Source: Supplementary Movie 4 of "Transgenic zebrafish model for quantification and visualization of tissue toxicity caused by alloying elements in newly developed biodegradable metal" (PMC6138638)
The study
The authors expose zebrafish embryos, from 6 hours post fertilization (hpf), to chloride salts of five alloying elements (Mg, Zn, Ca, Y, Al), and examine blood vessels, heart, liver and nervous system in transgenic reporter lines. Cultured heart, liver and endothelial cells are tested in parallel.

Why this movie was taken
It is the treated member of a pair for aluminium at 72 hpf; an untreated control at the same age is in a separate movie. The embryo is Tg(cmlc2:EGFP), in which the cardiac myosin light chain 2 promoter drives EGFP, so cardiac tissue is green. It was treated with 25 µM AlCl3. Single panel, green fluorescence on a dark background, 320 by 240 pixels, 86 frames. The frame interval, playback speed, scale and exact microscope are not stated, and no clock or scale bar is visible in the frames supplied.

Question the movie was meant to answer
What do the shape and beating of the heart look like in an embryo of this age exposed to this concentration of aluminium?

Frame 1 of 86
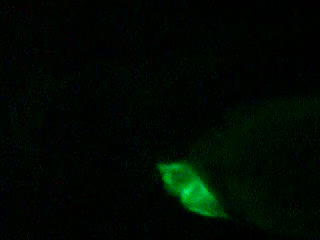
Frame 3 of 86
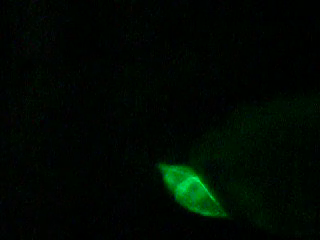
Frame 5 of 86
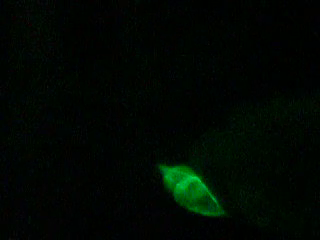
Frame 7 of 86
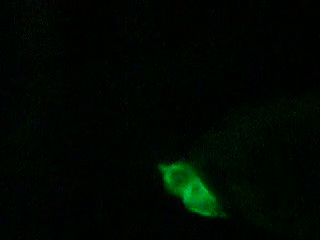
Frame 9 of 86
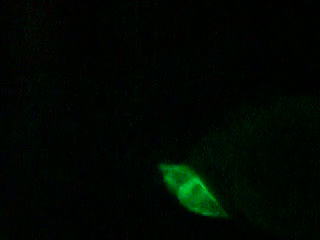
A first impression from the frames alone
The treated heart is drawn out end to end while its rhythm stays regular. Seen: the two chambers stay in line between two pointed ends in every beat, without the compact overlap expected after looping at 72 hpf. The kymograph shows eleven regular atrial contractions. From the earlier summary, not these frames: the controls overlap compactly and beat at a similar number of frames per cycle. Inference: aluminium present from 6 hpf may disturb heart shape without disturbing pacing or conduction. Either looping failed within the heart, or pericardial swelling pulled its ends apart. Body roll and variation between embryos remain possible, because there is one embryo per group.

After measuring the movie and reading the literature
One aluminium-treated fish heart is longer and narrower
In the one three-day-old aluminium-treated zebrafish embryo filmed, the heart looks longer and narrower than in the three other embryos filmed at that age and beats very regularly, but whether aluminium is the cause is untested, and the same paper counts a similar-looking heart as normal.

What cannot be settled comes first: the cause of this heart shape is untested. That would need looping angles in 3D, matched body roll, pericardial area, a pH control and more embryos, and none can be obtained from these files.

What is seen: in 1 of 1 aluminium movie at 72 hpf, the two heart chambers lie end to end between two pointed tips in every beat. At the same age, 0 of 3 other embryos (two controls, one yttrium) look or measure like this. The length-to-width ratio is 2.15-2.25 against 1.46-1.71, with no overlap of single frames at any of three thresholds. A measure based on the spread of brightness gives 2.14 against 1.52-1.61. Tip-to-tip length is 81.8 pixels against 63.9-70.0. Projected area is similar, so the heart is longer and narrower, not larger. The beat is very regular: 11 intervals of 7.55 frames on average, varying by 0.8%; the paired control is 7.43. Both main components of motion share that period, as one-to-one beating would give.

Two facts weaken an aluminium explanation. The paper's zinc-treated heart in Fig. 3b has nearly the same spindle outline and is counted as normal, and even its control heart looks about as long end to end, by eye and at a later age. Also, roll about the body axis cannot be read. Three facts weaken my preference for view and ordinary variation: none of the three comparators overlaps, M1 has similar tilt and yolk but a compact heart, and the 148-hour aluminium heart is also longer than its control, though in another view. I put view or ordinary variation at about 50%, mild general toxicity or stretching at about 35%, and looping failure caused by aluminium itself at about 7%.

The paper states 'there were no heart deformities' under aluminium and reports a slower heart (42.9 to 38.8 beats per 15 seconds at 72 hours). Its aluminium figure has no cmlc2 heart panel. The nearest paper opened reports looping disorder after isoniazid in the same type of reporter. What is left as new is one elongated heart under aluminium.

The statement about regular rhythm covers this embryo only. In the single 148-hour aluminium movie the chambers have different main periods, 7.17 and 10.5 frames, near 3:2. This may be partial block, but shared motion between overlapping chambers is not excluded and the chamber test was not run on its control.

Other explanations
(1) Mild general toxicity: delay, retained yolk or pericardial swelling holding the ends apart, about 35%. FOR: only 23.9% of embryos live at 25 uM; in Fig. 3b narrower hearts go with larger yolks, down to a thin CaCl2 heart in a swollen embryo. AGAINST: cardiac oedema scored in only 4.4 +/- 6.3%; M1 has a large yolk and a compact heart; no sac outline is visible. (2) Looping failure caused by aluminium itself, about 7%. FOR: exposure from 6 hpf precedes looping. AGAINST: no looping angle, 1 embryo, 'no heart deformities' in the text, similar outlines under Zn and Ca. (3) Acid from AlCl3, about 5%. FOR: no pH control found in the passages read; AlCl3 hydrolysis lowers pH. AGAINST: the dose is low, and acid effects in another study were strong only near pH 3.3-3.5. (4) Segmentation or camera artefact, about 3%: two measures agree.

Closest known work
Nearest opened: PMC7076990, isoniazid in cmlc2:GFP zebrafish: looping disorder at 48 hpf, lower heart rate, arrhythmia noted. Same reporter and class of phenotype; different agent, and rhythm not spared. Source PMC6138638 (opened): same movie; denies heart deformity under Al and shows a thin drawn-out heart under 128 mM CaCl2. PMC13333331 (opened): AlCl3 larval protocol, malformations at 150 uM, pH fall; no heart finding returned by the search terms. PMC6589083 (opened): effects of acid medium on zebrafish embryos. Abstracts only: PMC9231182, PMC9570284, PMC8633111, toxicants increase the distance between sinus venosus and bulbus arteriosus. LEFT AS NEW: only one measured elongated heart under aluminium, in a movie whose paper reports none deformed. No paper on looping under aluminium was found; papers outside PMC were not searched.

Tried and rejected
Threshold artefact: rejected by three thresholds and by moments. Beat-phase artefact: rejected, frame ranges do not overlap. Larger heart: rejected, similar area. In-plane tilt: rejected against M1 and M3. Roll: attempted from the faint background, not readable. Phase histograms to separate chambers: not decisive. Slower beat: only 1.6% more frames per beat than its paired control, though 11% more than M1; frame rate unknown. 'Aluminium spares conduction' as a group claim: dropped, because the 148 hpf movie has two chamber periods; each chamber there also carries the other's period as a second component, so overlap or shared motion is not excluded, and the same chamber test was not run on the 148 hpf control.

